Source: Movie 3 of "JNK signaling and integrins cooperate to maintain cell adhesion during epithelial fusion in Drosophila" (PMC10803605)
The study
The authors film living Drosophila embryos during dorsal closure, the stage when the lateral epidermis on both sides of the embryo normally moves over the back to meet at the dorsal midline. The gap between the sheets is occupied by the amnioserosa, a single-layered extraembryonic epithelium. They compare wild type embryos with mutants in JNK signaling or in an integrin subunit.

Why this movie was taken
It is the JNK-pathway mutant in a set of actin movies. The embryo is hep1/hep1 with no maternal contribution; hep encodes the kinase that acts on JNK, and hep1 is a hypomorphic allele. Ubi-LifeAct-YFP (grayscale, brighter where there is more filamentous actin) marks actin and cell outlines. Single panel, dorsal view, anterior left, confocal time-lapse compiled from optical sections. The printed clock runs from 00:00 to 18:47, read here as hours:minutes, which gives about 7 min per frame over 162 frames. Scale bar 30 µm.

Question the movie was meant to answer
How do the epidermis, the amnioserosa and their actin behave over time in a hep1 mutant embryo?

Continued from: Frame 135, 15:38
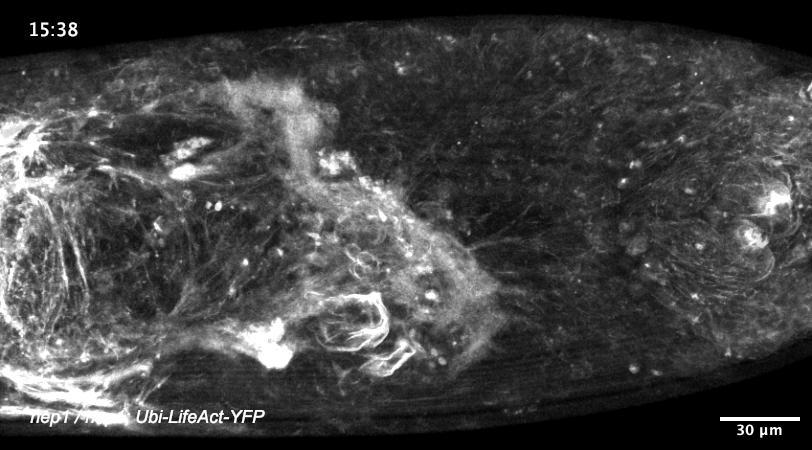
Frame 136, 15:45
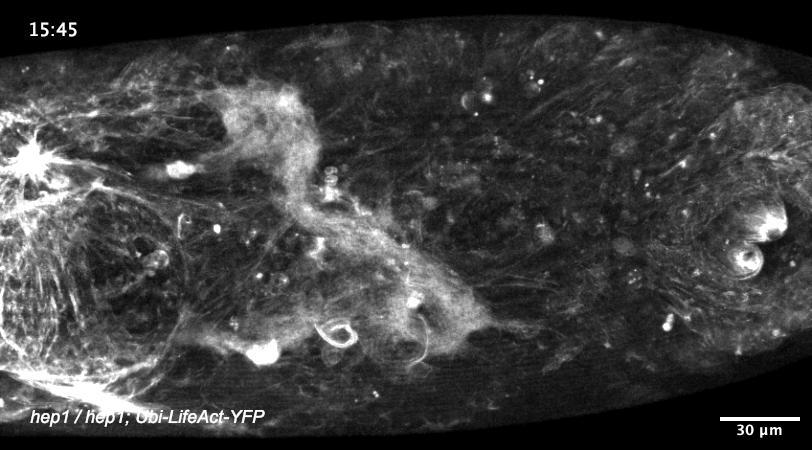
The hep1 embryo's main change here is probably a roll of the whole body, caused by a muscle twitch or a slow turn inside the eggshell. The spiracles shift sideways by about 9 µm and the neuropil tip by about 12 µm the same way, with little net posterior slide.

With the body still during this stack, the coiled structure appears as a simple ribbon loop about 16 µm across. The neighbouring fragment is not visible, while a thin, curved filament lies nearer the neuropil tip. So the many strands at 15:38 were probably, in part, one ribbon imaged several times as the body moved. A ribbon this narrow is hard to read as gut; a detached, recoiling muscle fibre, a trachea or a torn tissue strip is likelier, although the roll may hide part of it.

The exposed organ's rounded posterior border is visible, so it had not been released. Its fibres now converge on a star-shaped focus, fitting a muscle attachment. Beside the neuropil arm, part of an actin-rich clump resolves into rimmed round bodies, again suggesting hemocytes or dying cells. The head remains uncovered.

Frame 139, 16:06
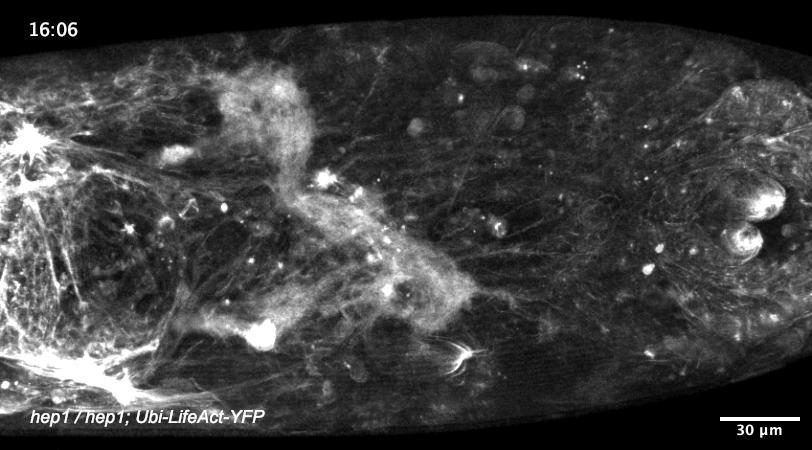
The hep1 embryo rolls back, undoing most of the sideways shift it made up to 15:45, so the roll was a reversible swing, probably muscular, rather than a steady turn. The spiracles return by about 8 µm, the compact body on the neuropil arm by about 7 µm and the rounded lobe by about 5 µm. The neuropil tip returns by about 10 µm and also falls back some 5 µm toward the head. The tip is therefore probably loosely held, or swings further because it lies at a different depth.

The ribbon loop shrinks to a thin crescent by 15:52, when a separate thin ring about 18 µm across, perhaps the curled filament, lies between it and the neuropil tip. Only a small curved piece is left at 15:59, and both are gone by 16:06. Such rapid loss argues further against gut wall and fits a recoiling detached fibre or a strand leaving focus. A fan of bowed actin fibres converging on one point appears beside the tip only at 16:06, probably a muscle end rolled into view.

The rimmed round bodies beside the other arm give way to a compact, spiky actin-rich body, favouring a hemocyte with protrusions, or a cell clump. The head remains uncovered.

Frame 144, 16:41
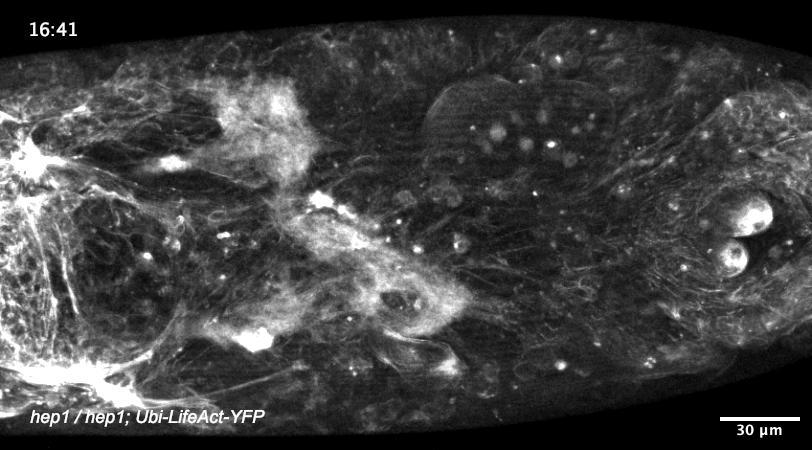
The hep1 embryo probably now has midgut or yolk-filled tissue rising toward its open or thinly covered back. A thin, smooth actin outline with a dim interior, only a faint arc some 20 µm across at 16:06, spreads mainly from 16:27 into a broad, possibly two-lobed bulge about 70 µm wide. Peristalsis or pressure could push it up. The spiracles shift only about 6 µm sideways, so rolling alone is a poor explanation, although movement into focus could exaggerate the growth.

The fan of fibres beside the neuropil tip resolves at 16:13 into a spindle about 40 µm long, which bends and dims by 16:41. This strengthens the muscle reading; a loosely anchored or detached fibre is likely, but weak integrin attachment is not shown.

The neuropil tip barely advances, while its actin-poor pocket widens from about 9 to 17 µm around small bright bodies, and the neck to the rounded lobe fades. Two spiky bodies on the arm stay close together and change shape, favouring hemocytes. The head remains uncovered.

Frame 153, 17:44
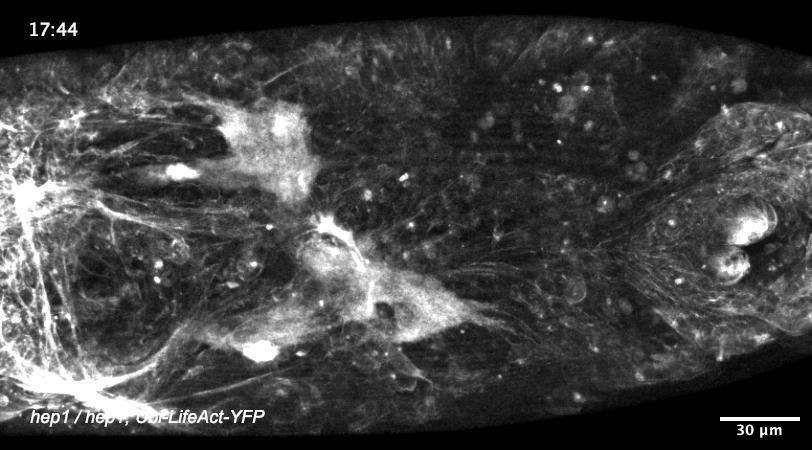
The hep1 embryo keeps twitching: the spiracles split into stacked arcs at 16:48, 17:16 and 17:23, as expected if they move while a stack is collected, so some muscle probably still contracts despite the failed closure. The spindle's zigzag strands at 17:16 coincide with one such stack; it then thins and is hardly visible by 17:44, through release or loss of focus.

The broad posterior bulge is gone by 17:02, so my midgut or yolk reading reflects only a transient rise or focus shift.

The probable neuropil does not advance. Its pocket shifts a few micrometres toward the head and its apex stays within about 2 µm of its starting level, while the spiracles move about 2 µm headward. The apex instead tapers and sharpens into a bundle of strands running toward the epidermal pinch, from 17:09 onward. These strands could be nerves or drawn-out tissue, but no renewed pull shows as displacement. The pocket narrows, and a dark gap replaces the neck to the rounded lobe, perhaps a stretched or parted bridge. The spiky bodies give way to a roughly 25 µm actin-rich streak along the arm, perhaps spreading hemocytes or a folded tissue edge. The head remains uncovered.

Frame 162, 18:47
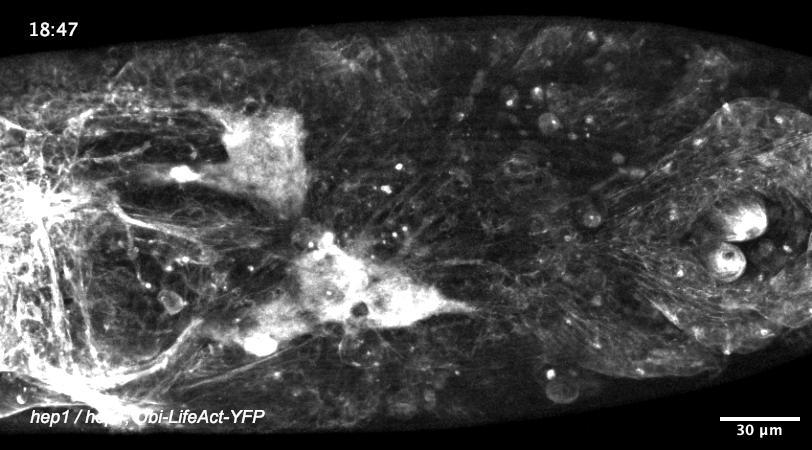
The hep1 embryo ends the movie with its probable brain neuropil drawing back toward the head. The tip and the pocket within it both retreat about 8 µm while the spiracles move less than 2 µm, so the tissue itself moves rather than the whole body. It also brightens, which could be condensation or better focus. The actin-rich streak along the arm still has spiky protrusions until 18:05; from 18:12 it breaks into small round bodies clustered at its end. This weakens the folded-edge reading and favours rounding hemocytes or fragmenting dying cells. The actin-poor pocket sharpens into a hole about 6 µm wide, perhaps a tract or a cell body, and the gap to the rounded lobe stays open.

The spiracles show stacked arcs again at 18:12, so twitching continues, with little net displacement.

The final state is partial closure: hairs and probable muscle form, but the head stays uncovered. Across the movie, the amnioserosa contracts and the epidermal margin makes a transient cable, so the failure looks more like lost anchorage and coordination than absent contractility. Integrin involvement is not tested here.

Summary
In wild type, amnioserosa contraction, the epidermal actin cable and zippering close the back together, while JNK signaling in leading-edge cells supports the cable and integrins help anchor the tissues. In this hep1 embryo, the amnioserosa starts as a continuous, actin-rich sheet within an uneven epidermal margin (00:00). The opening shortens until 02:27, then narrows from about 115 to 65 µm by 04:54. From about 03:02 gaps open at the anterior margin. The amnioserosa then recoils posteriorly, loses its anterior bridge by 07:07 and a lateral tether by about 07:42, and breaks down into a loose mesh and round bodies. The freed posterior epidermis gathers actin and pinches together by 08:59, but the pinch's bright actin focus fades by 09:13. The head is never covered: probable pharyngeal muscle stays exposed, and probable brain neuropil slides posteriorly from about 12:22, slows after 14:42 and draws back about 8 µm by the end. Meanwhile epidermal hairs form, and likely muscle twitching begins at about 10:30 and recurs to the end.

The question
The movie answers this partly. In this hep1 embryo, closure begins but fails anteriorly. The amnioserosa contracts, detaches and disintegrates (04:54–08:59). Leading-edge actin is discontinuous anteriorly at 00:00 but not absent, since it later lines parts of that margin (02:27) and concentrates along freed posterior edges (08:17–08:59). The study's wild-type LifeAct embryo instead has a continuous cable and has its gap nearly sealed when hair puncta are widespread; here puncta appear from about 03:09 with the opening still wide. The epidermis gathers posteriorly without a demonstrated midline seam, and the head remains open at 18:47. The sequence favours lost anchorage and coordination over absent contractility. The study's integrin mutant (mys1) also opens anteriorly and its amnioserosa breaks into round bodies, a resemblance consistent with weak adhesion. But adhesion was not imaged here, and tearing or defective head involution could contribute. One hep1 embryo cannot establish that JNK acts through integrins or how typical this outcome is.

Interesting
1. Freed epidermis makes an actin-rich edge that shortens after the amnioserosa detaches (08:17–08:59). Residual Hep activity or a JNK-independent wound response could drive it. I am fairly sure of the shortening, unsure of the cause. Image myosin and a JNK reporter, cut the edge by laser, and compare stronger hep alleles.

2. Probable neuropil is drawn posteriorly into a V (12:22–14:42), more than the spiracles move. Nerve cord condensation could pull it, or the uncovered head may let it bulge. Condensation is bidirectional and oscillatory and depends on controlled JNK signaling in neurons (PMC9905486), so hep1 could also alter it directly. The displacement is fairly certain; tissue identity and cause are not. Label neurons and glia, and block condensation or sever the strands at its tip.

3. Round bodies multiply as the amnioserosa disappears, and some later show rims and bright crescents (12:15, 14:56). In the study's Moesin-GFP hep1 embryo, similar bodies collect along the border of the shrinking amnioserosa, so many here are probably shed amnioserosa cells; hemocytes carrying debris may be mixed in. The amnioserosa normally dies by apoptosis after internalisation (PMC12402285), and round bodies also gather beneath the closed midline in the wild-type movie, so their presence alone does not show impaired clearance. Combine amnioserosa and hemocyte markers with a caspase reporter, and repeat without hemocytes.

